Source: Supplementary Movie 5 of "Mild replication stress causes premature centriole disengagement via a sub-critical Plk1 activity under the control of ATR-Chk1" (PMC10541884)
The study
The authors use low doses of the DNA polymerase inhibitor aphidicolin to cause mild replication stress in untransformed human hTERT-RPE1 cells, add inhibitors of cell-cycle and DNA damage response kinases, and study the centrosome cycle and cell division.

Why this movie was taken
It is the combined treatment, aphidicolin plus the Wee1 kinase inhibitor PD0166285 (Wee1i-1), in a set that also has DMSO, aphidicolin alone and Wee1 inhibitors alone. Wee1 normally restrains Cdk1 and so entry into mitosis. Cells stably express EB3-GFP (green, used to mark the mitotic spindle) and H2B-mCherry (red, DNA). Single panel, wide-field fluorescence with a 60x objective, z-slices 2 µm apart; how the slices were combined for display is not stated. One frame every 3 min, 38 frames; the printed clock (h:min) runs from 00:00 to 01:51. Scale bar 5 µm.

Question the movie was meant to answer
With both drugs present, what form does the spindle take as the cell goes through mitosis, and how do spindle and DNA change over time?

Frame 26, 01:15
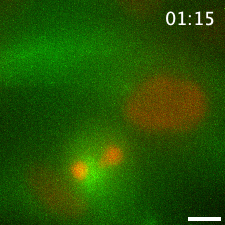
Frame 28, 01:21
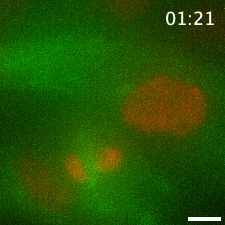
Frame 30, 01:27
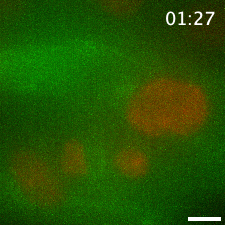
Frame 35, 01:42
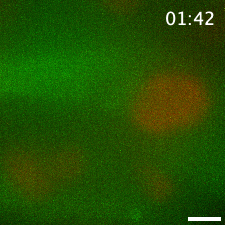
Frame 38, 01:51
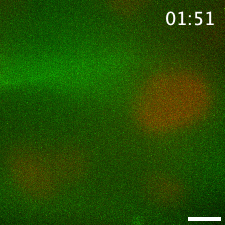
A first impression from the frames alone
The excluded masses seem to become the two nuclei, separating roughly across the old pole axis. Frames: the same two masses are traceable through the spindle stage and the exit. They smooth and swell, then move from about 5 µm apart at 01:21 to 13.5 µm at 01:42, without a visible EB3 bundle between them. Anaphase pulls along the previously visible pole axis do not predict this direction. Inference: cortical contraction or respreading may have partitioned chromatin already split into two, producing two nuclei without sister segregation. If so, the cell could look normally divided while its genome was divided without regard to sister chromatids. An anaphase after an unseen 90° turn remains possible.

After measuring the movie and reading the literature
DNA split beside the spindle, forming two nuclei
In the one cell filmed under this drug pair, DNA gathered in two clumps on either side of the spindle, and the same two clumps apparently became two separate nuclei with no normal pulling-apart of chromosomes visible at one frame every three minutes.

This is one cell of one; none of five cells in the other movies repeats it. No marker in the film reports replication, kinetochores, cyclins or membrane, so whether sisters parted cannot be tested here.

What is seen: the cell makes a small bipolar EB3 spindle, and its chromatin does not form a plate. It condenses as a curved rim and then as two lumps on either side of the spindle, 78-90° from the spindle axis for half an hour. The H2B valley between the lumps is at most 0.60 of the lumps in 24 of 24 frames. The same measure on control plates gives 0.76-1.01 in 15 of 15 frames from four cells, so it would have found a filled plate.

The lumps stay resolved to the end, so at 3 min resolution they look continuous with the two nuclei. They first close from 7.7 to about 4.5 µm as the spindle collapses, then open to about 13 µm by 01:42, at most 1.9 µm per frame. In four of five other movies one mass gives a pair 48-69 px apart (7-10 µm where the scale was measured) in one frame. The Wee1i-2 cell lacks a clear jump, and control daughters also move slowly after theirs, so slow opening alone proves little.

The first reader's directional argument is weak. The assembly turns while the spindle fades, and the final separation is only about 25-40° from the last clear pole axis. It is across only the fading EB3 band at 01:18-01:24, which may just fill the gap between nuclei. An anaphase after an unseen turn remains possible (about 20%), as does an optical cut through a ring-shaped plate (about 15%). Two daughters cannot be told from one binucleate cell, and focus drift prevents DNA measurement.

The most economical reading is a premature, under-replicated mitosis that sheds bulk chromatin from the spindle and exits without segregation (about 55%). The kind is known: Wee1 loss in HeLa clusters kinetochores away from chromosomes, and most cells exit without segregation. Cause and mechanism here are inferred.

The source paper shows this cell in Fig. 3A as a bipolar spindle. Its insets display the two lumps to 01:15 without comment and stop before the nuclei form. What remains new is the fate of the lumps in one RPE1 cell.

Test: full stacks with centromere and membrane markers in this combination, following both nuclei.

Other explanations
(1) Anaphase after an unseen spindle turn, about 20%. For: EB3 signal round at 01:12, as an end-on spindle would be; masses within 4.6 µm at 01:18; left mass a bar across the separation axis at 01:21; final direction near the old pole axis. Against: two masses resolved in all 24 frames, no fast step. A merge and re-split between two frames cannot be excluded.
(2) Two cut edges of a ring-shaped plate in one focal plane, then a partly normal anaphase, about 15%. For: chromatin curves round the spindle at 00:27-00:36, early valley is shallow (0.60), z display unstated, focus drifts. Against: valley falls to 0.26-0.27 for 12 min, while control plates stay at 0.76-1.01.
(3) One binucleate cell rather than two daughters: compatible with all of the above and undecidable, no cell border visible.
(4) Identity swap with the neighbour nucleus, below 3%: the three-body fit keeps all three apart.

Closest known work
Nearest: PMC5650293 (opened, passages): Wee1 inhibition (MK-1775) or knockdown in HeLa gives premature mitosis with centromere/kinetochore proteins clustered away from condensed chromosomes; live H2B/tubulin imaging shows most cells fail to align and exit 'without chromosome segregation'. It also describes the earlier MUG studies. Same: Wee1 loss, failed alignment, exit without segregation. Left as new: untransformed RPE1, PD0166285 with low-dose aphidicolin, and two lumps flanking the spindle that appear to become two nuclei, in one cell.
PMC7542455 (opened, passages): WEE1 inhibition with replication stress in RPE-1 raises bridges and lagging chromosomes; no spindle-excluded chromatin in the passages read.
PMC9635308 (opened, keyword search without match; abstract): WEE1 plus DDK inhibition forces premature mitosis and mitotic catastrophe.
The primary MUG papers were not found.

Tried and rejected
DNA content of the two masses: aperture sums fall with defocus and the fitted R/L ratio runs from 3.4 to 0.8 because the left mass overlaps a neighbour. Furrow in smoothed green: no readable border. Spindle angle after 01:24: signal near noise. The first tracker slipped towards the neighbour from about 01:42; the three-body fit was used. Slow opening as stand-alone proof against anaphase: rejected, since controls also move slowly after their jump.

